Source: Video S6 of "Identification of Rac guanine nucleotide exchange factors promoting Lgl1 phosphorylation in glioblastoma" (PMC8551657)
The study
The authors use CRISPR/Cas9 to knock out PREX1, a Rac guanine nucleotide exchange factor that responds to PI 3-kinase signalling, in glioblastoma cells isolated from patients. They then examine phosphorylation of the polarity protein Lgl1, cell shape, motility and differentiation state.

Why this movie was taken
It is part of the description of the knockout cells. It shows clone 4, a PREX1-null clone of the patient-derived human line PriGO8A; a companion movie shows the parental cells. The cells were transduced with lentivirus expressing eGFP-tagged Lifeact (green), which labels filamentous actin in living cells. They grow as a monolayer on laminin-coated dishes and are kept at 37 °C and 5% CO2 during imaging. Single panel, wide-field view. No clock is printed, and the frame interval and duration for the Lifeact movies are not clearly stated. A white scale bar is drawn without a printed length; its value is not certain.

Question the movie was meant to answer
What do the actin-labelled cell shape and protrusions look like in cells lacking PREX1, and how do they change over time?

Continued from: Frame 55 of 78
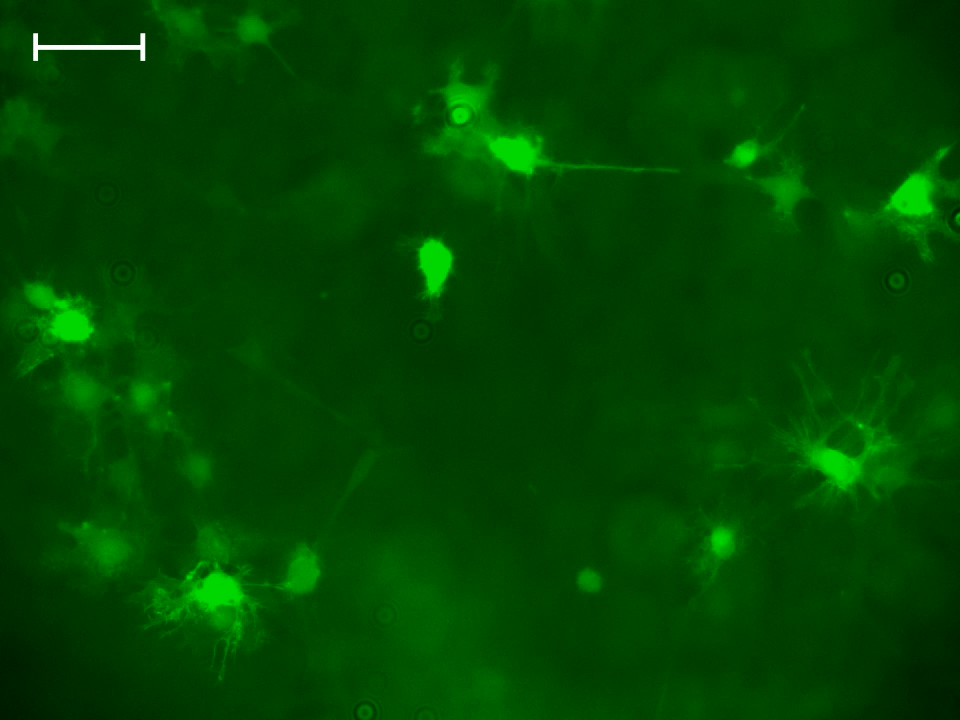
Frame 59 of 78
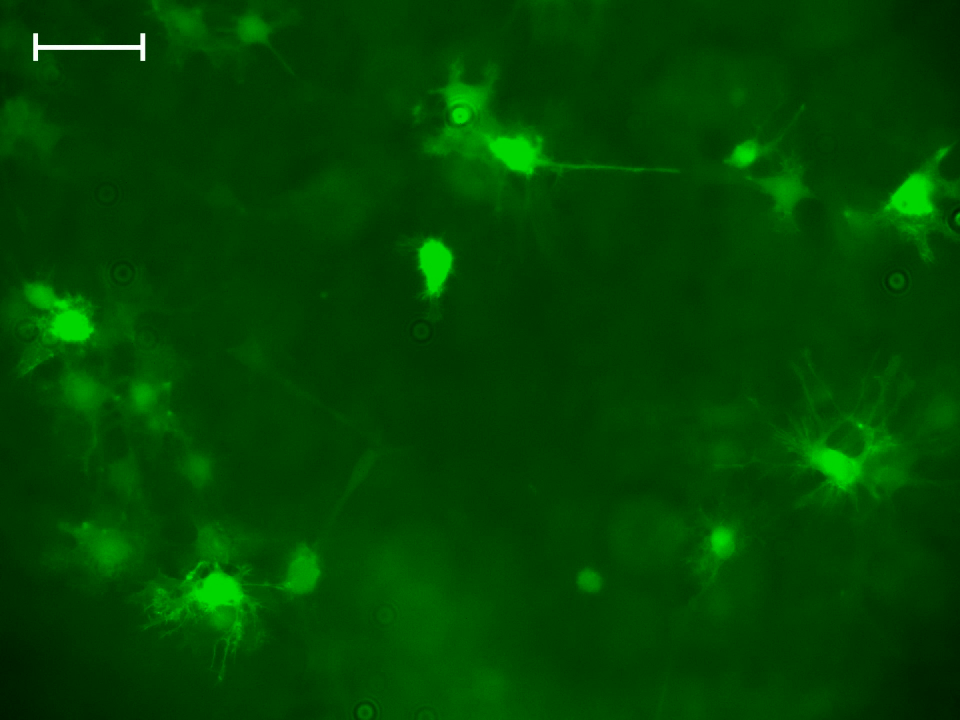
The PREX1-null cells show no biological change here: the central cell's faint tether, the long process and the radiating arms all keep the same form. As before, this is most likely one recorded image held over several movie frames, so it cannot show whether release of the tether or actin turnover has paused.

The held view does show how differently neighbouring cells of this clone arrange their actin. The large radiating cell has processes around most of its perimeter, while the smaller cell beside it concentrates its longer, frayed processes on one side and has only short, fine ones elsewhere. Some cells therefore still build or retain protrusions asymmetrically without PREX1, perhaps through uneven laminin adhesion or other polarity cues. Lgl1 phosphorylation is not reported here, so this shape cannot be read as a measure of its activity.

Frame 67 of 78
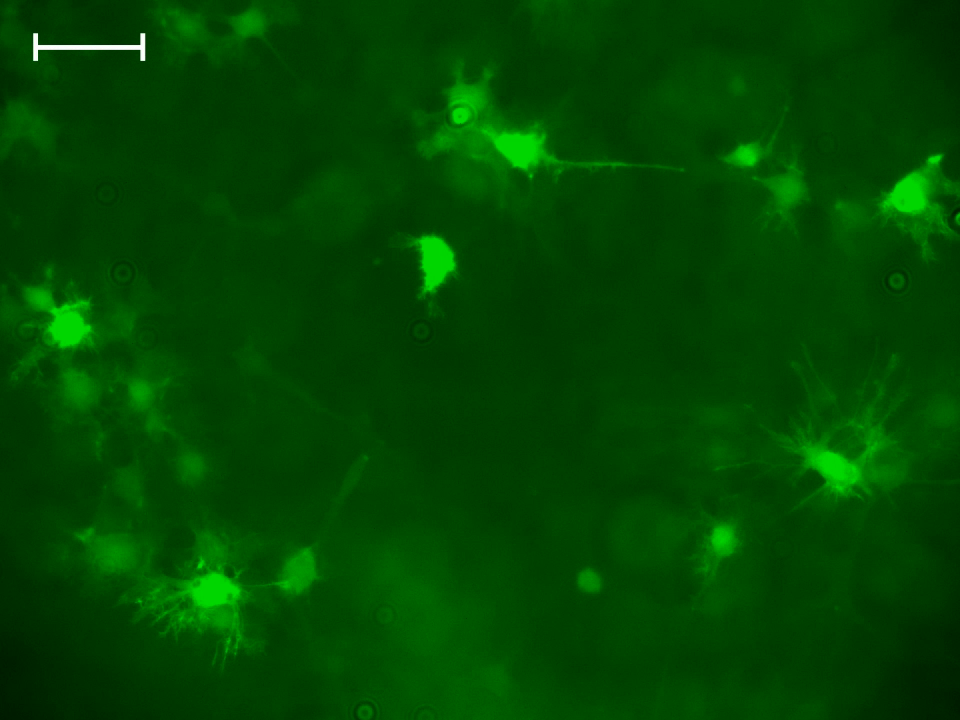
The PREX1-null central cell stops smoothing and re-spreads, bowing into a crescent held at its upper corner and lower end. The thin sheet at its upper corner reaches farther toward the old contacts, and short spikes reappear along that flank. The lower tether keeps a small flared end, so it has not let go. An inward-curved edge between two attached points fits cortical tension between laminin adhesions. Re-spreading also argues against mitotic rounding.

The lower-left spiky cell changes a tangled mesh of side processes into straighter, more radial rays that reach slightly farther, while its lowest ones shorten. The bright far-left cell becomes star-shaped, with pointed projections around much of its edge. Filopodium-like bundles built through Cdc42 or formins could explain both, though retraction fibres can look similar.

The far-right cell does the opposite, drawing its upper process back into a Lifeact-rich knob. The faint three-cornered cell loses its last side arm and becomes a spindle with a Lifeact-rich spot at its free end, a simplification of shape seen in few other cells here. The long process keeps roughly its length, but its tip and body both shift slightly outward, so that tip may be less firmly anchored than I suggested.

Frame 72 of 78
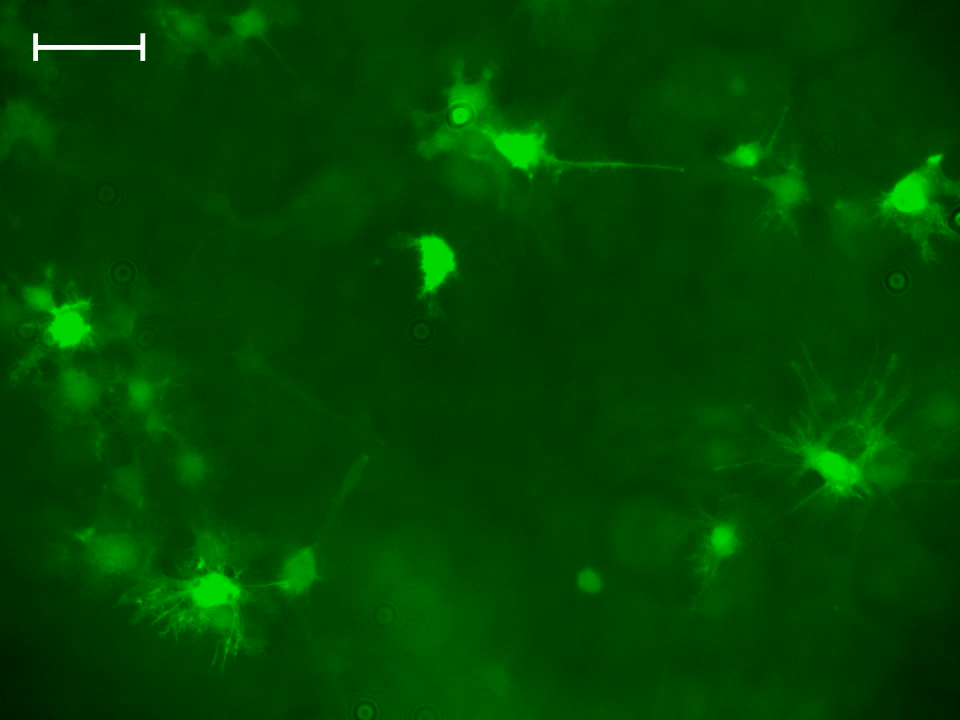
The PREX1-null cells show no biological change here. The central cell keeps its crescent shape and flank spikes, the lower-left spiky cell keeps its straight rays, and the far-right cell keeps its Lifeact-rich knob. With even the finest processes unchanged, this is most likely one recorded image held again, so it cannot show whether the central cell's re-spreading is lasting or whether actin turnover has slowed.

The held view does show a different kind of cell beside the compact neighbour of the spiky cell: a faint spindle whose slender lower arm ends at that neighbour and whose wider upper part carries a small Lifeact-rich spot at its tip. This is the body of the faint cell that began with several slender arms, now drawn out along one axis, and not a protrusion of the neighbour. It has none of the fine fringe seen on other cells. The two cells may touch, but this view cannot separate contact from overlap. Cells of this clone therefore range from spiky to nearly bipolar without PREX1, and the parental movie is needed to tell whether that balance has shifted.

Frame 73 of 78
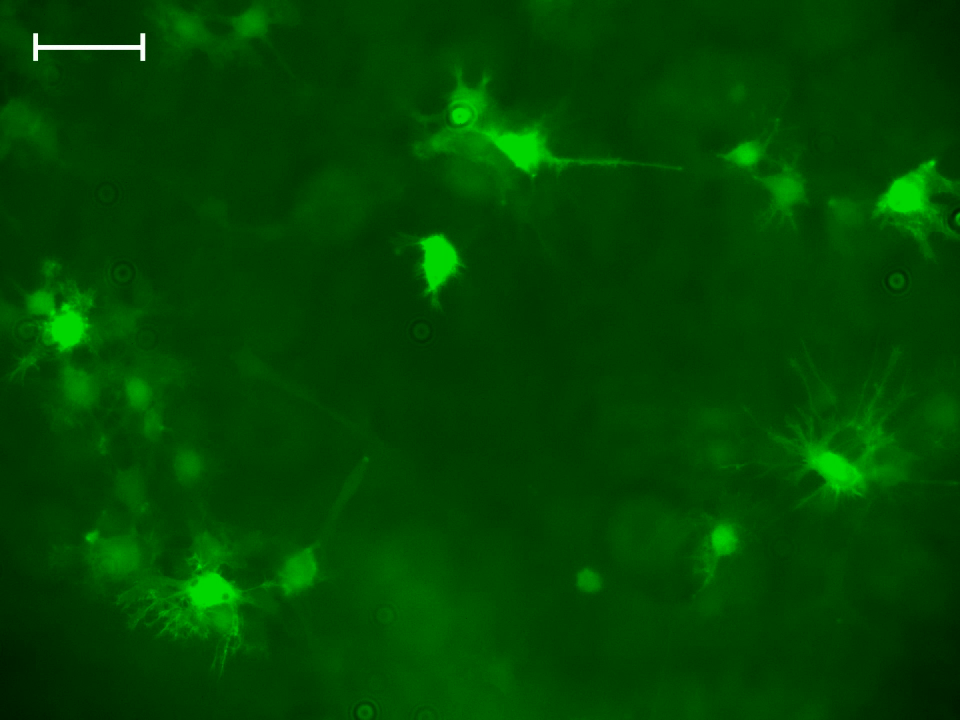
The PREX1-null cells are rearranging actin around their edges again, with little body movement. The central cell keeps re-spreading: its crescent fills into a broader, angular body with short spikes on both flanks, while its upper-corner sheet narrows and its lower end shortens. Local assembly now probably outweighs cortical contraction along the flanks.

The lower-left spiky cell turns its straight rays into a curved, branching fan, and the faint sheet between its upper rays is still there. Rays may be bending or joining as branched actin fills between them, perhaps through remaining Rac activators. Its faint neighbour on the far side condenses a pointed projection into a compact Lifeact-rich knob. The far-right cell draws its own knob closer to the body, where it merges into a wider, angular edge with a small bright tip left. Knobs therefore look like reversible actin gathering rather than final collapse.

The faint spindle cell beside the compact neighbour keeps its Lifeact-rich tip in place, so it is not clearly advancing. The long process also persists, with fewer side projections at its base.

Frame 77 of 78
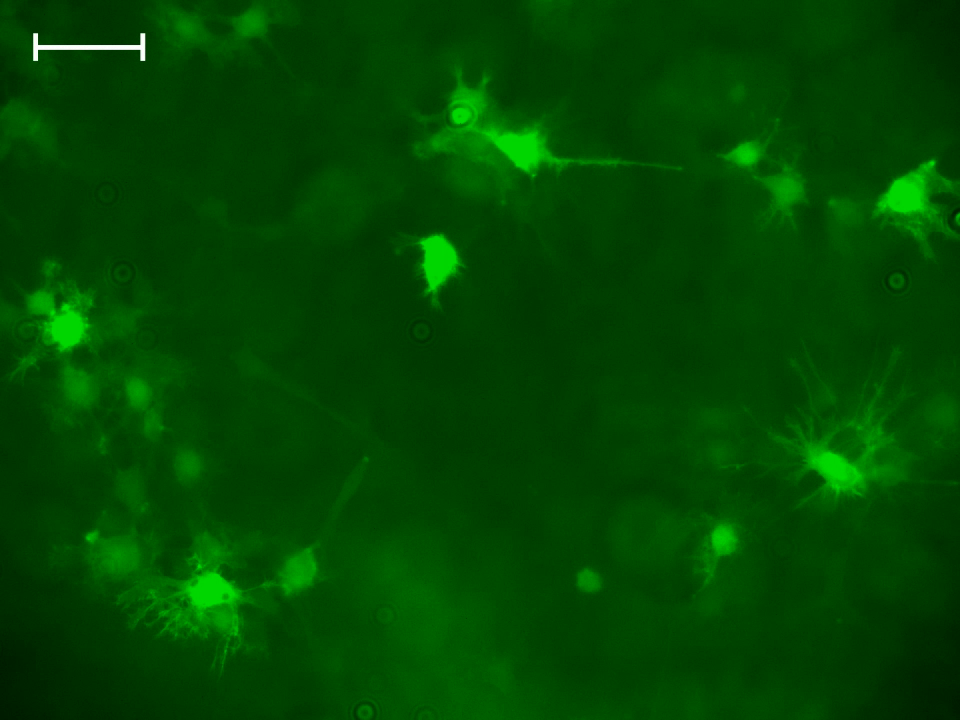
The PREX1-null cells show no biological change here: the central cell keeps its broad, angular body, the lower-left spiky cell keeps its branching fan, and the long process keeps its reach. This is most likely one recorded image held again, so it cannot show whether the central cell's re-spreading will last.

The held view does refine my description of the large radiating cell. Its longest arms lie mainly on one side, where Lifeact-labelled strands also arch around an open gap, while much of the opposite flank carries short spikes. The strands may be arms that have joined, or the actin-rich rim of a thin sheet. Protrusion length is therefore still uneven around this cell without PREX1, probably through local adhesion and other Rac or Cdc42 activators. Whether that unevenness is weaker than in parental cells needs the companion movie.

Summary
These PREX1-null glioblastoma cells continually rebuild actin-rich protrusions on laminin, and most bodies move little. In other work, PREX1 responds to PIP3 and Gβγ and activates Rac, and reducing it slows PriGO8A cells (PMC5352422). Rac drives branched actin through WAVE and Arp2/3. Without PREX1, other Rac activators, Cdc42 or formins probably sustain assembly, while contraction and adhesion release probably drive withdrawal.

At frame 1 the cells carry fringes, spikes and long arms. By frame 23 the far-right cell has absorbed its stout process. The central cell loses about a third of its lower fringe between 23 and 31, becomes a smooth ovoid by 45–49, spreads a thin sheet from its upper corner by 55, then re-spreads to an angular body by 77. It ends about 0.4 scale bar from its start, roughly one body width, along a nearly straight path. The spiky cell rebuilds its processes into a curved fan by 73–77. The long process persists, although its body moves toward the nearly fixed tip. The movie holds only 13 different images, each for six frames, so frame counts cannot give rates.

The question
PREX1-null cells show varied shapes: radial spikes (frames 1, 23), a fringe mainly on one side (1), long processes (1–77), a smooth round cell and a branching fan (77). Protrusions extend, retract and change form; knobs and points interconvert (23, 31, 37), and the central cell smooths, then re-spreads (49, 59, 77). Fine spikes and branches are more obvious than broad, persistent sheets, although small ribbed fans appear (23, 31, 59). PREX1 is therefore not essential for dynamic or asymmetric protrusions. The companion parental movie shows more arms ending in broad, ribbed fans, which suggests reduced sheet formation without PREX1. In fibroblasts, complete Rac loss removes lamellipodia but leaves filopodia and thin veils between them (PMC3817791), so the fans here do not prove residual Rac activity. Many bright parental bodies also stay nearly in place, so slow bodies alone do not mark the knockout. With one field of each, a firm answer needs more fields and clones, PREX1 re-expression and known timing.

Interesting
1. The central cell moves about one body width with no broad leading sheet on the side it moves toward, while spikes and fans trail behind (frames 23–49). Contraction and release at the rear may drive it. Confidence is high for the movement and low for the cause. Test: myosin and paxillin labels with a Rac activity sensor, with and without myosin inhibition.

2. The long-process cell moves nearly 0.2 scale bar toward a nearly fixed tip, shortening the shaft by about an eighth (frames 1, 49, 77). The process may be an anchored traction cable. Confidence is high for the shortening and low for traction. Test: traction-force microscopy, laser cutting of the shaft, and tubulin and paxillin labels.

3. A faint cell with several slender arms narrows into a spindle, loses its side arm and gains a Lifeact-rich tip, while its lower arm ends at the compact neighbour (frames 1, 49, 67–77). It may be elongating, or withdrawing arms while holding that contact. Confidence is high for the change and low for contact. Test: membrane labels in different colours for neighbouring cells, with confocal imaging.

